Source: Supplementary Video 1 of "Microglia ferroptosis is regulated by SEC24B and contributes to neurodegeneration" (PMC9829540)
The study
The authors grow human iPSC-derived neurons (motor neurons), astrocytes and microglia together, and use iron plus RSL3, an inhibitor of GPX4, to induce ferroptosis, an iron-dependent form of cell death. They test how each cell type responds and what the microglia do in it.

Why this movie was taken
It is the culture containing microglia, paired with a second video of a culture without them. The treatment is not printed in the frames; from the text it should be 1,600 µM iron (FeSO4) + 1 µM RSL3. The single panel shows transmitted light in grey with Draq7, a dye that marks dead cells, in red. No colour separates the cell types. Imaging was on an Incucyte S3; the methods state one image per hour. The printed clock runs from day 0, 0:00 to day 1, 0:00 (24 h). Scale bar 200 µm; field 0.85 x 0.63 mm.

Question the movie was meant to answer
In a treated culture that contains microglia, does cell death occur, and if so when, where and how much?

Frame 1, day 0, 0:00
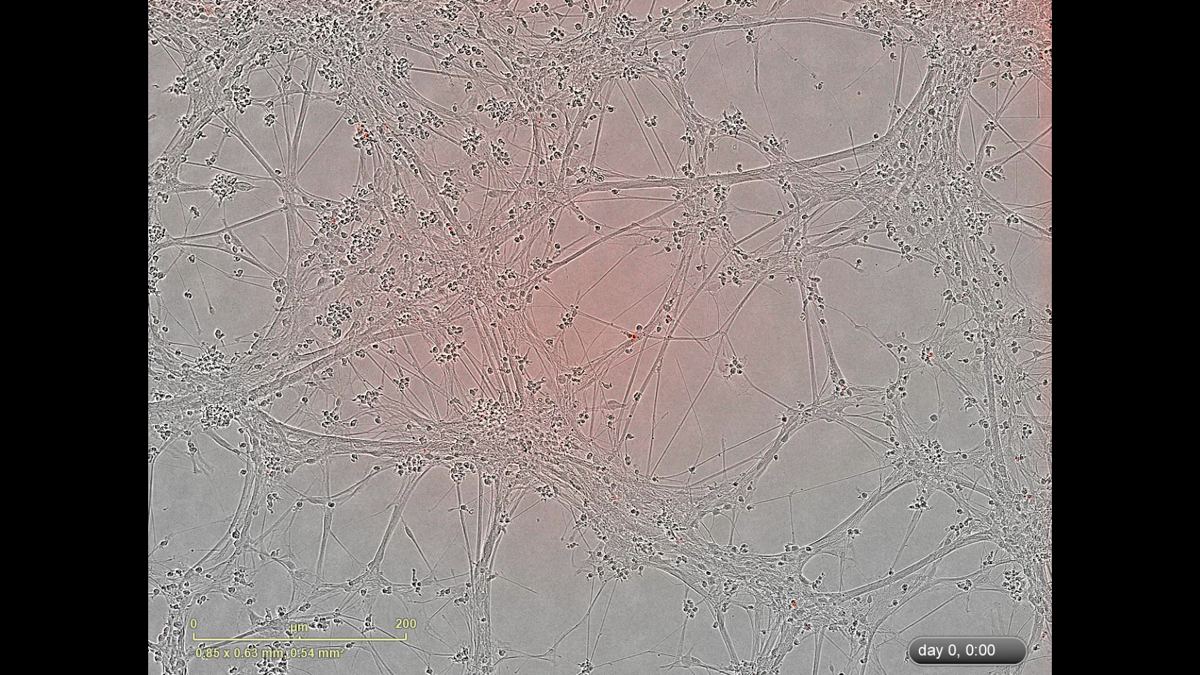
This culture is a living network of human iPSC-derived motor neurons, astrocytes and microglia. The neurons have bundled their neurites into thick cables joining dense cell aggregates, with finer processes crossing the open ground between them. Astrocytes probably lie flattened within the mats, supporting the neurons. Many small, compact cells sit singly or in grape-like clusters on the cables. The clusters are probably rich in microglia, because I find none like them in the paired microglia-free culture, but no label separates the cell types and single neuronal cell bodies can look similar.

Normally GPX4 uses glutathione to reduce lipid peroxides in membranes before they propagate. RSL3 disables that repair, while added ferrous iron fuels the radical chemistry that spreads peroxidation, so the treatment should push cells toward ferroptotic membrane rupture. Microglia take up and store iron, and in rodent primary cultures they were far more sensitive to RSL3 than neurons [PMC9469838], so they could succumb first or harm their neighbours. Draq7 enters only cells whose membrane has failed and binds their DNA, so it reports death but not its mechanism or the cell type.

At clock zero the network is largely intact: neurites are continuous and taut, and only about 20 cells hold compact Draq7 signal, probably the background death of a long-term culture. The broad haze also covers cell-free ground, so it is background rather than death.

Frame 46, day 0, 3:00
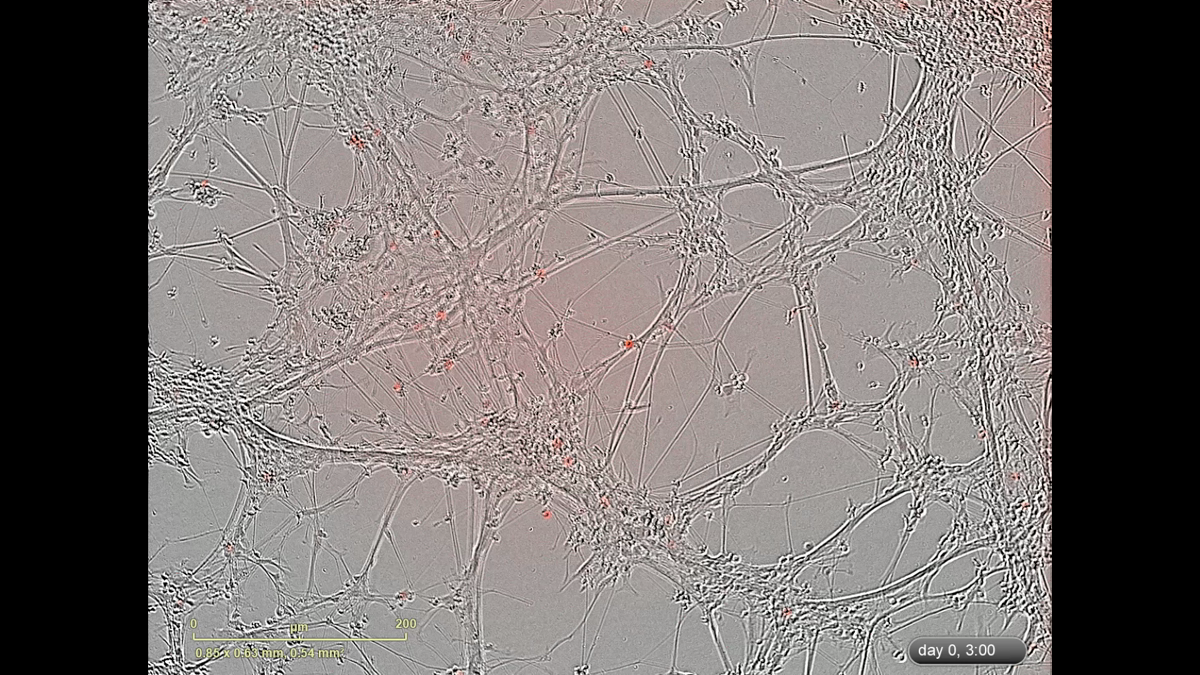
The first cells are losing membrane integrity, while most of the network holds. Draq7-positive cells rise from a scattered few to a few dozen, some already stained by the first hour and others added over the next two. They sit singly or in small groups across the aggregates and along the cables, with no advancing front, so cells are probably crossing their own thresholds independently. With GPX4 blocked, a cell should survive until its remaining lipid antioxidants, such as vitamin E and the FSP1–CoQ10 system, are overwhelmed. Cells with more iron or more oxidisable lipid could fail first; whether these are microglia cannot be told here. Some early signal may also be dye slowly entering cells already dead.

The neurite cables remain continuous and taut. The dead cell on a fine neurite crossing stays in place throughout, so it has not been cleared. The cells' switch from dark and round to ridged comes largely from a focus shift, not collapse.

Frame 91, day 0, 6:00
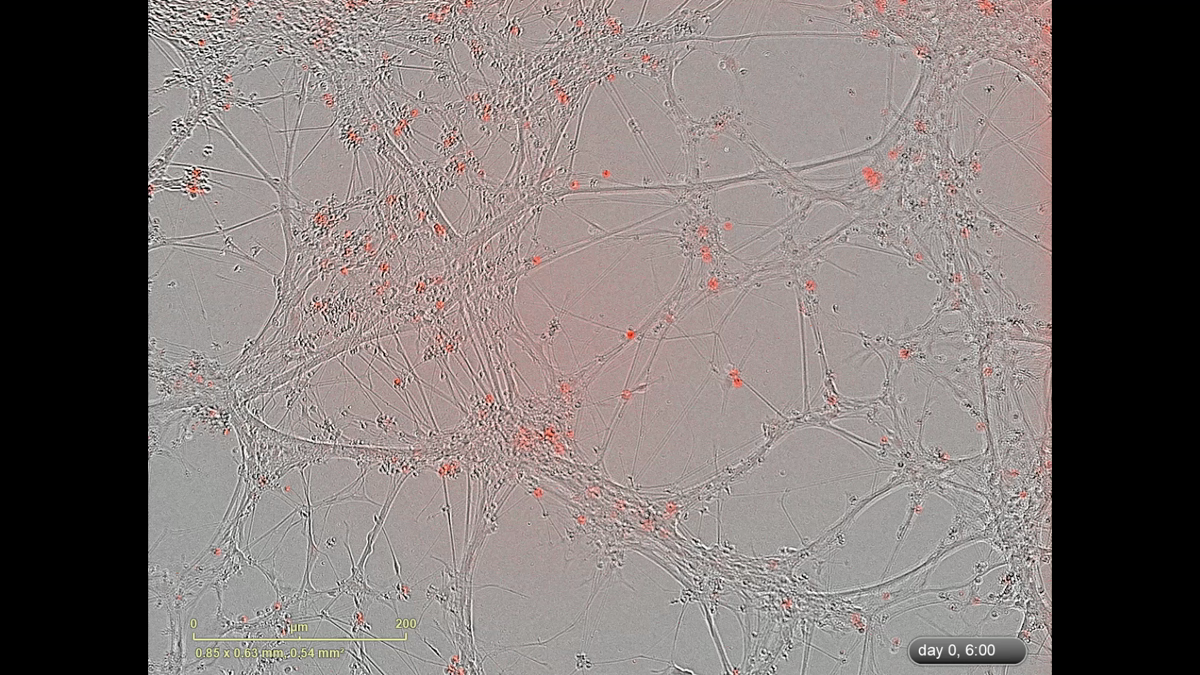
Cell death is now accelerating: Draq7-positive cells go from a few dozen to well over a hundred, with a modest rise by 4:00 and larger ones by 5:00 and 6:00. This delayed, steepening course fits antioxidant reserves running out across many cells at similar times, though Draq7 cannot prove ferroptosis.

Much of the new death falls within the grape-like clusters and aggregates. A small group at a neurite junction on open ground, unstained at 3:00, begins taking up dye by 4:00 and is bright by 5:00; a cluster on the far left goes from one stained cell to several. Neighbours may share a vulnerable cell type or iron load, or dying cells may pass on oxidative damage, so the earlier suggestion of independent deaths is less secure. Still, unstained cells remain beside stained ones, and no front crosses the culture.

The main neurite cables still span their gaps, so membrane failure at cell bodies is outpacing any gross network collapse. Their fainter outlines are partly focus.

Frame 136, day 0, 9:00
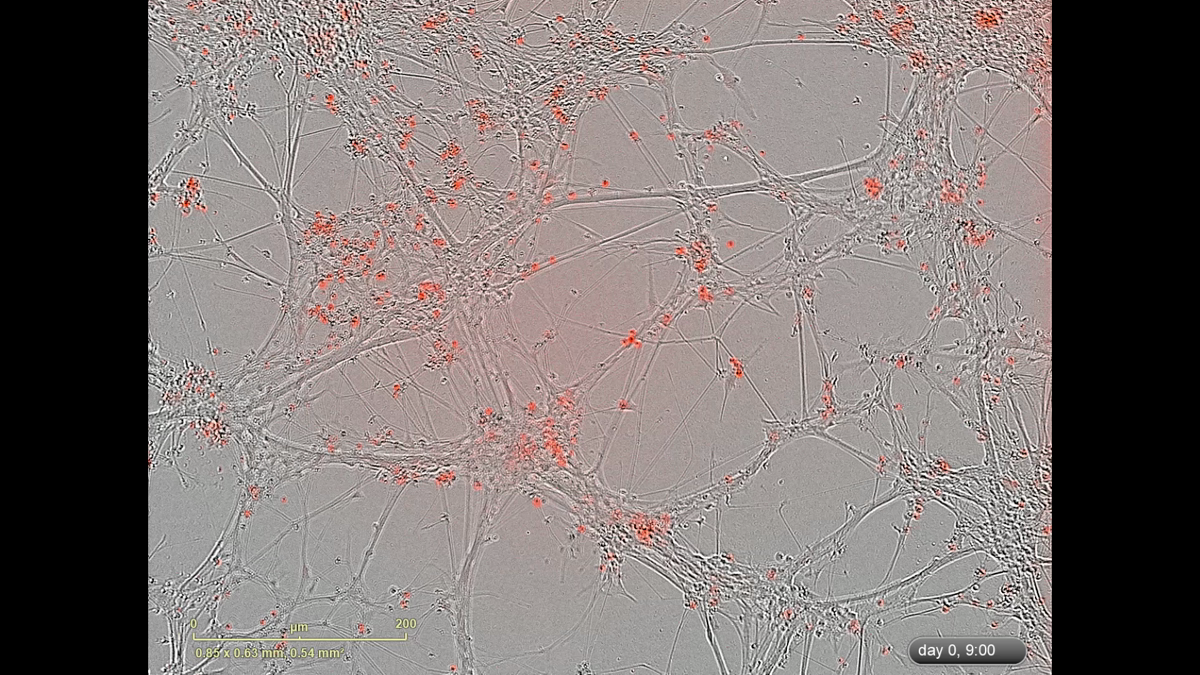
Membrane failure now spreads within cell groups that had held only a few dead members, and Draq7-positive cells more than double, with the main jump between 7:00 and 8:00. In the left-hand aggregate, a mostly unstained ring-like cluster begins taking up dye by 7:00 and is bright by 8:00; a lone dead cell on a neurite crossing gains stained neighbours by 8:00. Groups along the right-hand network also begin to fill in. Near-synchronous loss among neighbours fits shared depletion of antioxidant reserves, or a shared vulnerable cell type. It could also be contagion: in other cultured cells, ferroptosis can spread between neighbours through closely apposed membranes [PMC11947162]. Here the hotspots light up separately, with no front linking them, and many unstained cells remain.

Earlier-stained groups largely stay where they were, so removal of corpses, by microglia or otherwise, is not keeping pace with death. The main cables still span their gaps. Fine parallel neurites above the central aggregate look softer at 9:00, which could be early degeneration, but focus shifts make this uncertain; the rounder cells at 7:00 were also a focus effect.

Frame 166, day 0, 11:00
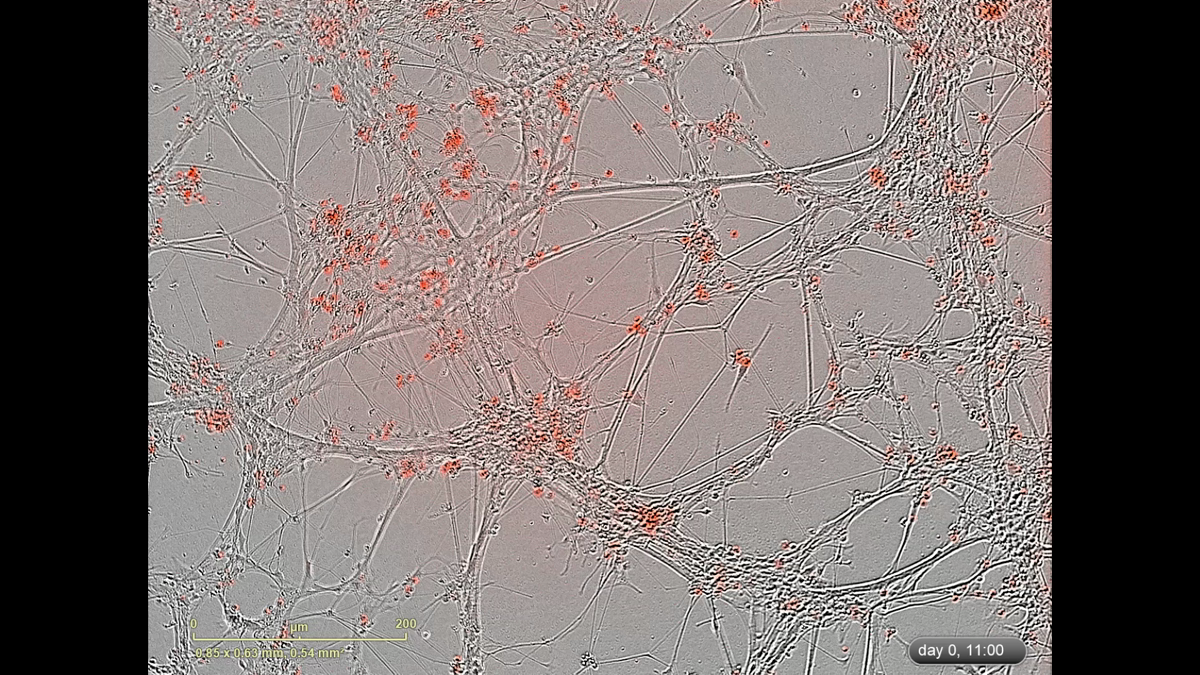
Death is still accumulating, but more by filling in groups already affected than by reaching new ground, and the overall rise looks smaller than over the previous two hours. Cell groups in the upper-left aggregates and the far-left node hold more or brighter Draq7 signal by 10:00–11:00. The most vulnerable cells may already have failed, leaving neighbours with less iron or stronger antioxidant reserves such as FSP1–CoQ10. Many unstained cells still sit among stained ones, so contagion, if present, is incomplete.

The stained groups on the open-ground neurites remain in place, so no corpse clearance is evident there. One lone cell near the central aggregate loses much of its signal by 11:00, perhaps from DNA breakdown or from focus.

The fine parallel neurites that I suspected of degenerating at 9:00 are straight and continuous again, so that softness was focus. Axons thus outlast many cell bodies. Pale, bubbly areas in the upper-left aggregate at 11:00 could be swelling cells, but cells there lie at several depths, so this needs later confirmation.

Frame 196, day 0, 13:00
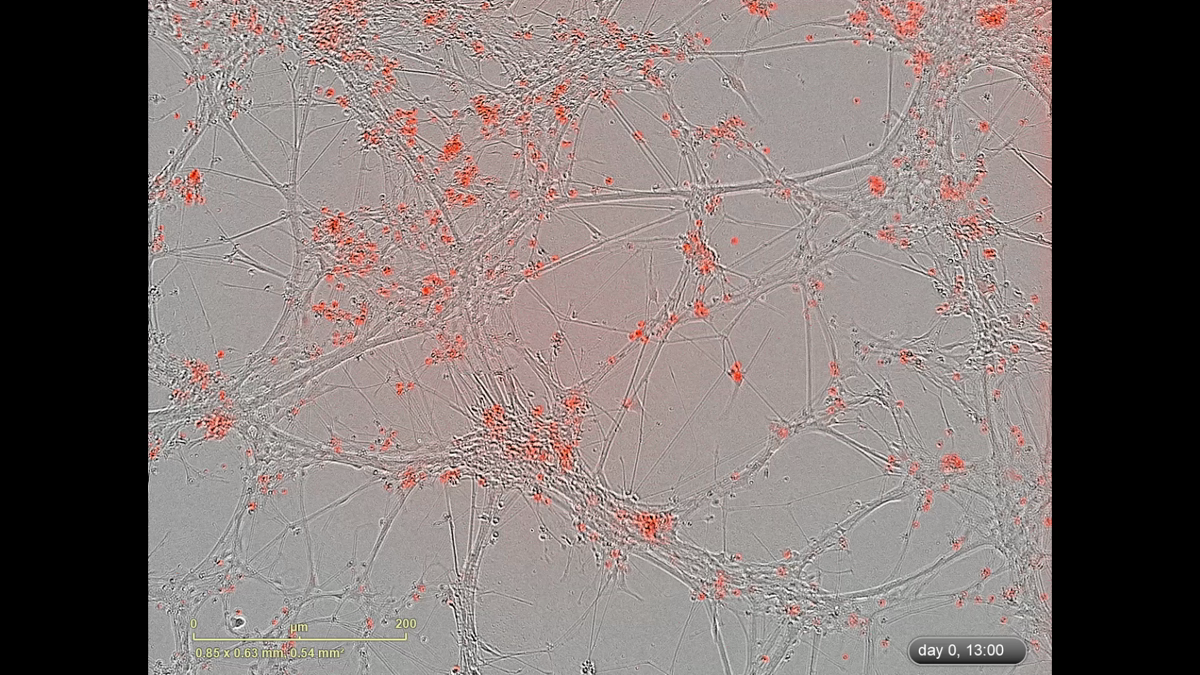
The culture keeps losing cells and the pace picks up again: the Draq7 signal rises by roughly 60% between 11:00 and 13:00, as established groups fill in and more small groups appear along the right-hand network. The losses remain patchy. The compact cluster at the lower-right neurite node completes a slow recruitment: it held one stained cell at 4:00 and was about half stained by 8:00–11:00, and by 12:00–13:00 it is a nearly continuous patch. Its members have failed one after another over about eight hours, which fits unequal reserves or damage passed stepwise between touching cells better than a single shared deadline. At 12:00, many rounded, unstained cells line the nearby cables, so proximity to dead cells does not ensure rapid death. These cells may be a less sensitive type, such as neurons, or still have lipid antioxidants in reserve.

The main cables still span their gaps, and the dead group on the open-ground neurites persists, so neither network breakdown nor corpse clearance is evident there. The pale, bubbly areas that I suspected were swelling cells at 11:00 now resolve into ordinary fibres and cells, so that appearance was focus.

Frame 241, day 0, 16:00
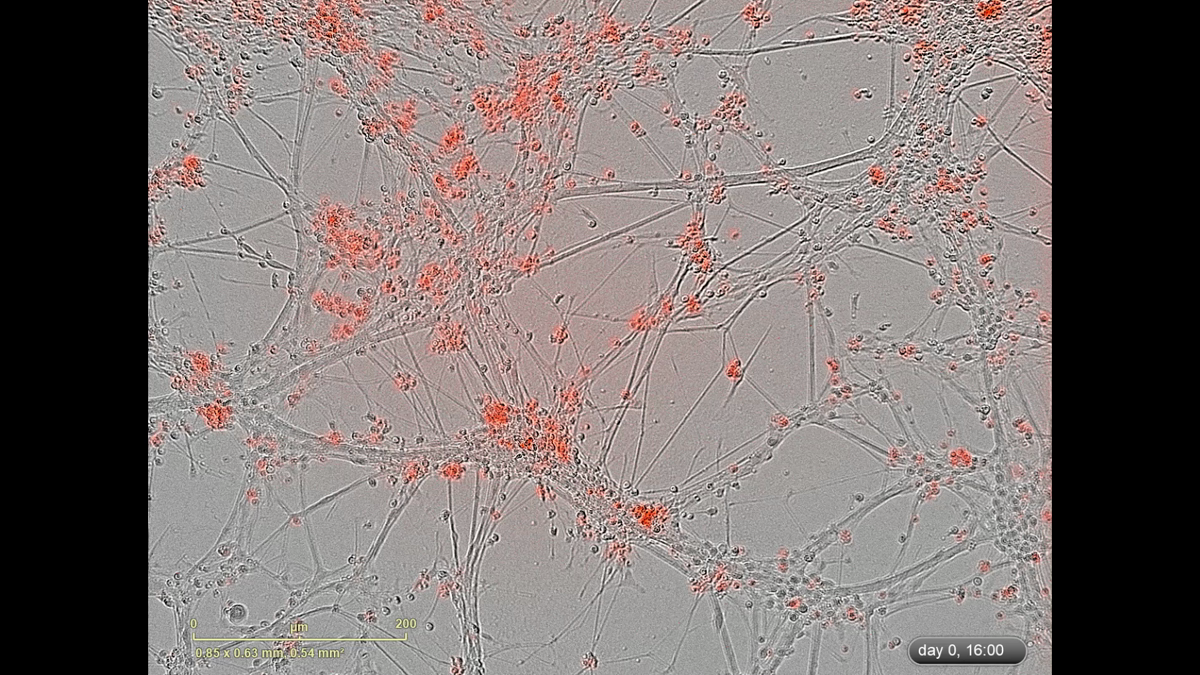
Death continues at a slower pace, mostly by recruiting remaining cells within affected groups. Draq7-positive cells increase modestly through 15:00, with filling in the upper-left aggregates and the central aggregate. By 16:00 the patch beside the upper-middle cables looks nearly continuous, though defocused dye exaggerates its spread. A small cluster on fine neurites above the central aggregate, unstained at 13:00, is stained by 16:00, so vulnerable cells are still failing separately from the large hotspots.

Many unstained cells still line the right-hand and lower cables. They have kept their membranes intact for 16 hours, probably through lower iron load or defences independent of GPX4, but their identity is unknown. Their sudden roundness at 16:00 resembles ferroptotic swelling, but it appears field-wide as the dye softens, and similar rounding reversed earlier, so focus is likelier.

The main cables still span their gaps, and the dead group on the open-ground neurites remains, with no sign that microglia have removed it.

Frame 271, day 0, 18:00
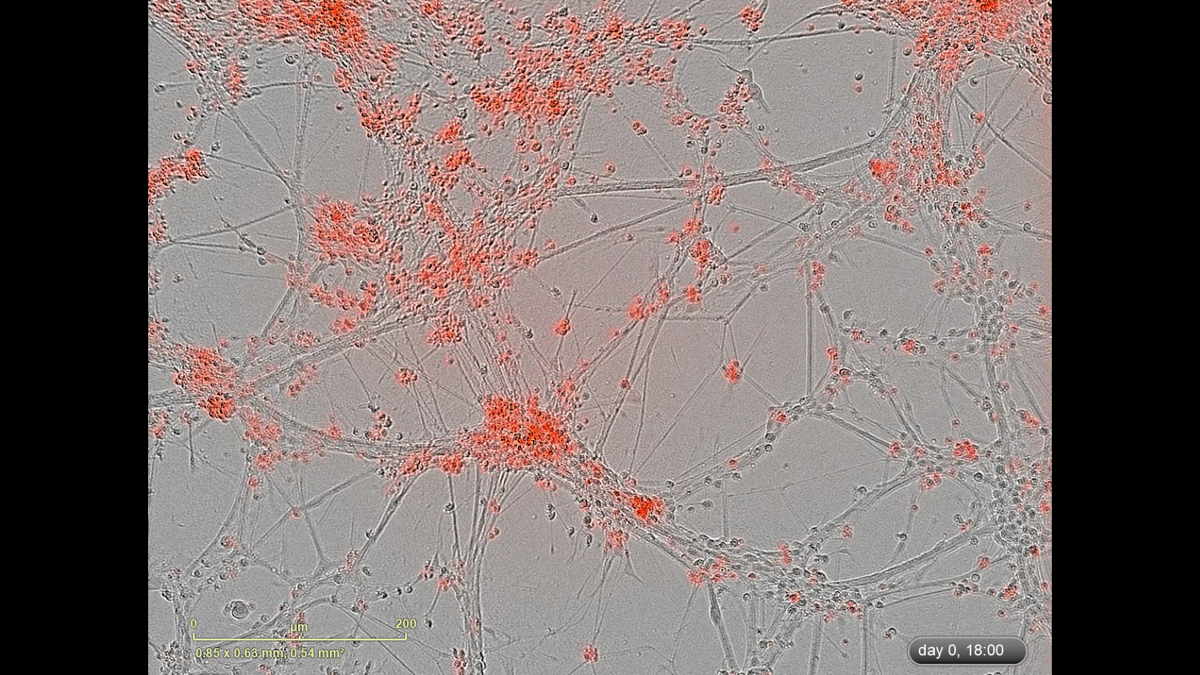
A second, steeper phase of death is under way, and it starts on the left. By 17:00 the upper-left aggregates gain many Draq7-positive cells and the gap between the two dead groups at the far-left node begins to fill. By 18:00 those groups have merged, the central aggregate goes from patchy to almost continuously stained, and dye appears in many cells of the upper-right aggregate and the cables below it. The Draq7 signal rises by about a third in each of these hours, after roughly 10% an hour from 13:00 to 16:00; the gain at 17:00 comes in a sharper frame than 16:00, so blur cannot explain it.

The earlier slowing was therefore not exhaustion of the vulnerable cells. The survivors' backup lipid defences are probably now failing, perhaps worsened by oxidised lipid, iron or toxic signals from dead neighbours. Regions enter this phase in turn rather than together, which fits a spreading influence or a gradient of exposure better than one shared time limit.

Cells along the far-right and lower cables remain mostly unstained. The sudden roundness at 16:00 disappeared by 17:00, confirming focus rather than swelling. The main cables still span their gaps, but one fine neurite above the central aggregate now looks beaded at 18:00, which may be early degeneration. A large, elongated, unstained cell on the upper-right neurites begins to draw in its body. The dead group on the open-ground neurites remains uncleared.

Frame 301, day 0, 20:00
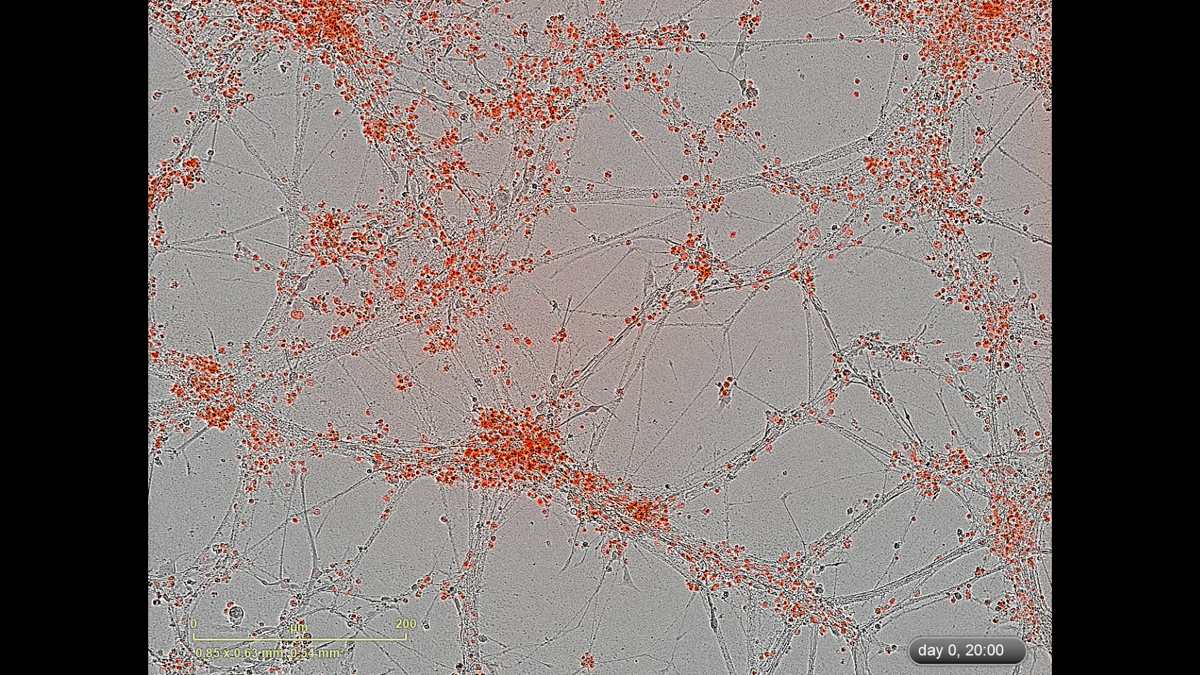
The cells that had held out now lose membrane integrity, and death becomes culture-wide. By 19:00 Draq7 appears in much of the far-right network and lower cables, one to two hours after the upper-left and central aggregates; by 20:00 most round cells there are stained. In the sharp 20:00 frame about nine in ten compact round cells across the field are Draq7-positive. My suggestion that these cells might be resistant now looks wrong: their defences mostly delayed death. With GPX4 blocked, the last lipid antioxidants are probably exhausted. The staggered order, upper left first and lower right last, suggests that dying regions may hasten the next, although a gradient of reagent or cell density would look similar.

Neurites are probably failing too. The fine neurite that looked beaded at 18:00 stays beaded under similar focus at 19:00, and many others look granular at 20:00, though the sharper focus exaggerates this. Beading fits local membrane or cytoskeletal failure after cell bodies die.

Some larger, paler nuclei, perhaps of astrocytes, hold faint Draq7. Other large, pale cells still exclude the dye but are changing shape: the one on the upper-right neurites has drawn in its elongated body and rounded up, and another beside the central aggregate has thickened from a thin, flat form into a spindle. This retraction suggests stress or loss of adhesion in flat, astrocyte-like cells whose membranes still hold. Corpses still persist.

